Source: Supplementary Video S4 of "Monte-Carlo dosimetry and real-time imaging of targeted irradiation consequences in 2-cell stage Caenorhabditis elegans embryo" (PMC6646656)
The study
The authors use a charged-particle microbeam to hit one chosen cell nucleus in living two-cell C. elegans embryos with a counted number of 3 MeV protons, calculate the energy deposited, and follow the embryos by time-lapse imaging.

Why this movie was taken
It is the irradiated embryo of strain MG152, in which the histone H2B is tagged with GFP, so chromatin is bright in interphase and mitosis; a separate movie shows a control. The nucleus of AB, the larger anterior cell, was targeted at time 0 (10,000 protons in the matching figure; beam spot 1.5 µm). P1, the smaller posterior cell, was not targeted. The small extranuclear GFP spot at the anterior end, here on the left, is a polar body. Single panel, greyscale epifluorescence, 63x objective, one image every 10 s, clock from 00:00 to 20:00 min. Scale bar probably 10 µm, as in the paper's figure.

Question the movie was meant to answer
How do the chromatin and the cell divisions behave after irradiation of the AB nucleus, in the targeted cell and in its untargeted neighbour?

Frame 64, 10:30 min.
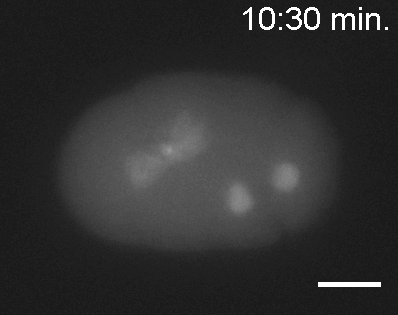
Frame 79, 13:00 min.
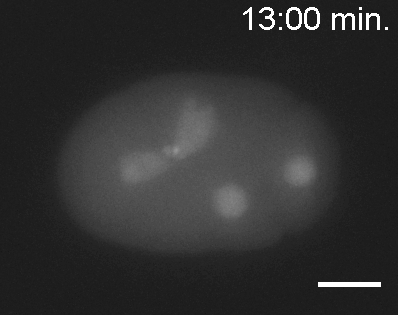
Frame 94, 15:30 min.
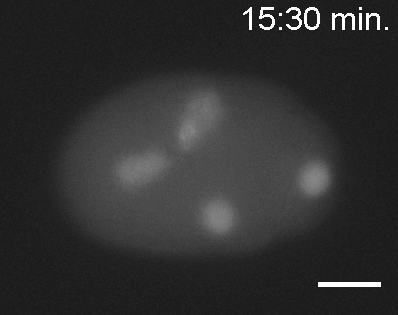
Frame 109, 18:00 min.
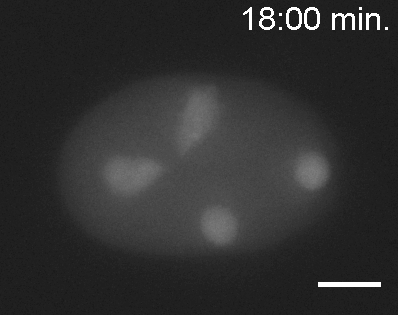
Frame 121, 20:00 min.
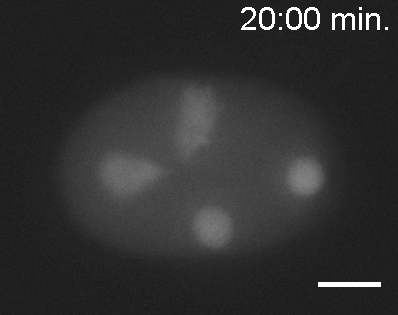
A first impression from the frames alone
ABa and ABp re-aim their pointed ends at one shared point that sinks toward EMS. Seen: the two nuclei do not just keep their taper after the visible chromatin link fades. At 13:00 their long axes are nearly in line, at roughly 160 degrees by eye. By 20:00 they form a V of roughly 110 degrees, and both tips still point to the same place, now about 3-4 µm to the EMS side of the line joining the nuclear centres. The centres separate from about 10.5 to 14 µm meanwhile. Inference: a stiff or frozen envelope would keep its shape but has no reason to keep aiming at a common moving point. A residual strand held at a fixed structure, such as the midbody or the ABa/ABp/EMS contact, would do this while centrosome forces pull the outer ends away. This strengthens the tether reading in the notes. Caveat: one focal plane, and whole-embryo tilt could alter the projected angles.

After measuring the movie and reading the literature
Damaged sister nuclei stay pointed toward their former link
After proton damage leaves a chromatin bridge, the two daughter nuclei stay drawn out and angled toward the site of their former connection, on the side where normal division carries the midbody, but the movie cannot show whether a physical link still holds them there.

The movie cannot show that a link still holds these nuclei, and two tests bear against assuming it. No strand appears along the V-shaped path in the late gap, although an added thread of about 3-7% of nuclear contrast would stand out. And in the other irradiated embryo the V outlasts release of the tail by at least 2 min. A V alone is therefore not proof of a live tether.

The V itself is real in this one pair, with smaller changes than described. The angle between long axes is about 136° at 13:00 (up to 150° by centre-to-tip direction), not 160°, and 100-109° at 20:00, with a rise on the way. The centres part from 9.9 to 14.1 µm, then stop. Crossing of two axes is unavoidable in a plane; the informative part is that the beaks' own directions cross 1-2 µm ahead of both ends in four of four late windows. The crossing drifts about 2 µm toward EMS after 16:00, more than frozen axes predict, and not like a fixed pivot. Most of the turning is ABa's, and its lengthening may be growth.

S6 repeats the V after the AB division, making 2 of 2. There ABp's tail stretches from 5.6 to 9.4 µm, then retracts by about 3.4 µm between 12:10 and 12:50; ABp rounds, ABa follows slowly, and the centres reach 22 µm. That is good evidence for tension, in one nucleus of one embryo, with a nucleoplasmic label. Bridged pairs at S6's next division are only gently bent (about 147-161°), so a sharp V is not a general mark of bridges. Two of two controls have rounded nuclei that settle 18-22 µm apart. S4 remains at 14 µm and tapered, but its bright bead leaves the bridge for ABp by 15:30, which fits a link already lost.

The direction is expected: the normal AB furrow sweeps the midzone against EMS (PMC6983721), and worm bridges gather at the midbody and retract from it (PMC5820297). I infer that the bridge drew the nuclei toward a midbody carried to EMS (about 75%), and give a link lasting to 20:00 about 40%. No midbody, membrane or depth information tests this.

Fig. 5a arrows this gap as a DNA bridge at 18:00 and 20:00, while the text says cytokinesis broke the bridges. The parts read give no angles, separations or retraction. The images of Figs S1-S4 could not be opened. It is a modest new case of known behaviour.

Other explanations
1. Link already lost; beaks are slowly relaxing or set shapes, turned by cell rearrangement (about 40%). For: no strand; bead drawn into ABp by frame 94; S6 V outlasts release; S6 ABa stays elongated for minutes after release. Against: S6 ABp rounds within about 1 min, whereas S4 elongation stays 1.4-1.8 (ABa) and 1.9-2.2 (ABp) to 20:00; no shortening of ABp; frozen-direction axes miss the late crossing.
2. Geometry alone (true in part, about 15% as a full account): two axes in a plane must cross, and nuclei parting along a curved egg give a V. Against: crossing lies 1-2 µm ahead of both beaks in 4 of 4 windows.
3. Growth and lobe widening shift the fitted axes (about 15% as sole cause): ABa's area grows about 1.6-fold and its axis ratio is only 1.4-1.5. Against: beak-only directions still give 116 to 101°.
4. Tilt in depth (under 10%): in-plane rotation is excluded, depth is not.
5. Failed cytokinesis, both nuclei in one cell (about 10%): the ABa/ABp membrane is not visible in S4; the paper mentions incomplete division.
6. Polar body as obstacle (under 5%): the paper reads the bead at the bridge as a polar body; S6 shows the V with no labelled polar body.

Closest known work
Nearest: PMC5820297 (opened, passages). C. elegans bridges gather into the midbody, then resolve and retract from there, and can persist into the next division. Same tether site and retraction; no nuclear axes or V in the passages read.
PMC6983721 (opened): normal AB furrow is one-sided, sweeps the midzone to EMS, remnant engulfed by EMS. Same place and direction; no bridges in the passages read.
PMC12528419 (opened): bridged human nuclei are oval along the bridge and under tension. Same principle, other system.
PMC5087666 (opened): AB midbody internalised by a neighbouring non-daughter cell.
PMC10131833, PMC12940321: abstracts only.
Left as new: the measured V and its EMS-ward drift (2 of 2 AB divisions for the V, 1 for the drift), and the contrast between a retracting tail (S6) and persistently tapered nuclei 14 µm apart (S4).

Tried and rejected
Fixed pivot for both axes: about 16° drift in ABa. Frozen axis directions: miss the late crossing. In-plane embryo rotation: under 1.2°. Residual strand: none, with injected threads as positive control. V as proof of a live link: rejected, since the S6 V outlasts retraction. General rule that bridged sisters form a sharp V: not supported at S6's second division, where axes differ by 23-33° in the ABp pair (frames 260-284) and about 19° in the ABa pair (frame 284), i.e. interior angles of about 147-161°. Reduced separation as proof of tethering: only 1 embryo, and S6 was itself delayed before release. Membrane enhancement: EMS edge visible in S6, unusable in S4. A check frames 90-94 at the low threshold merged ABa with background and were dropped.

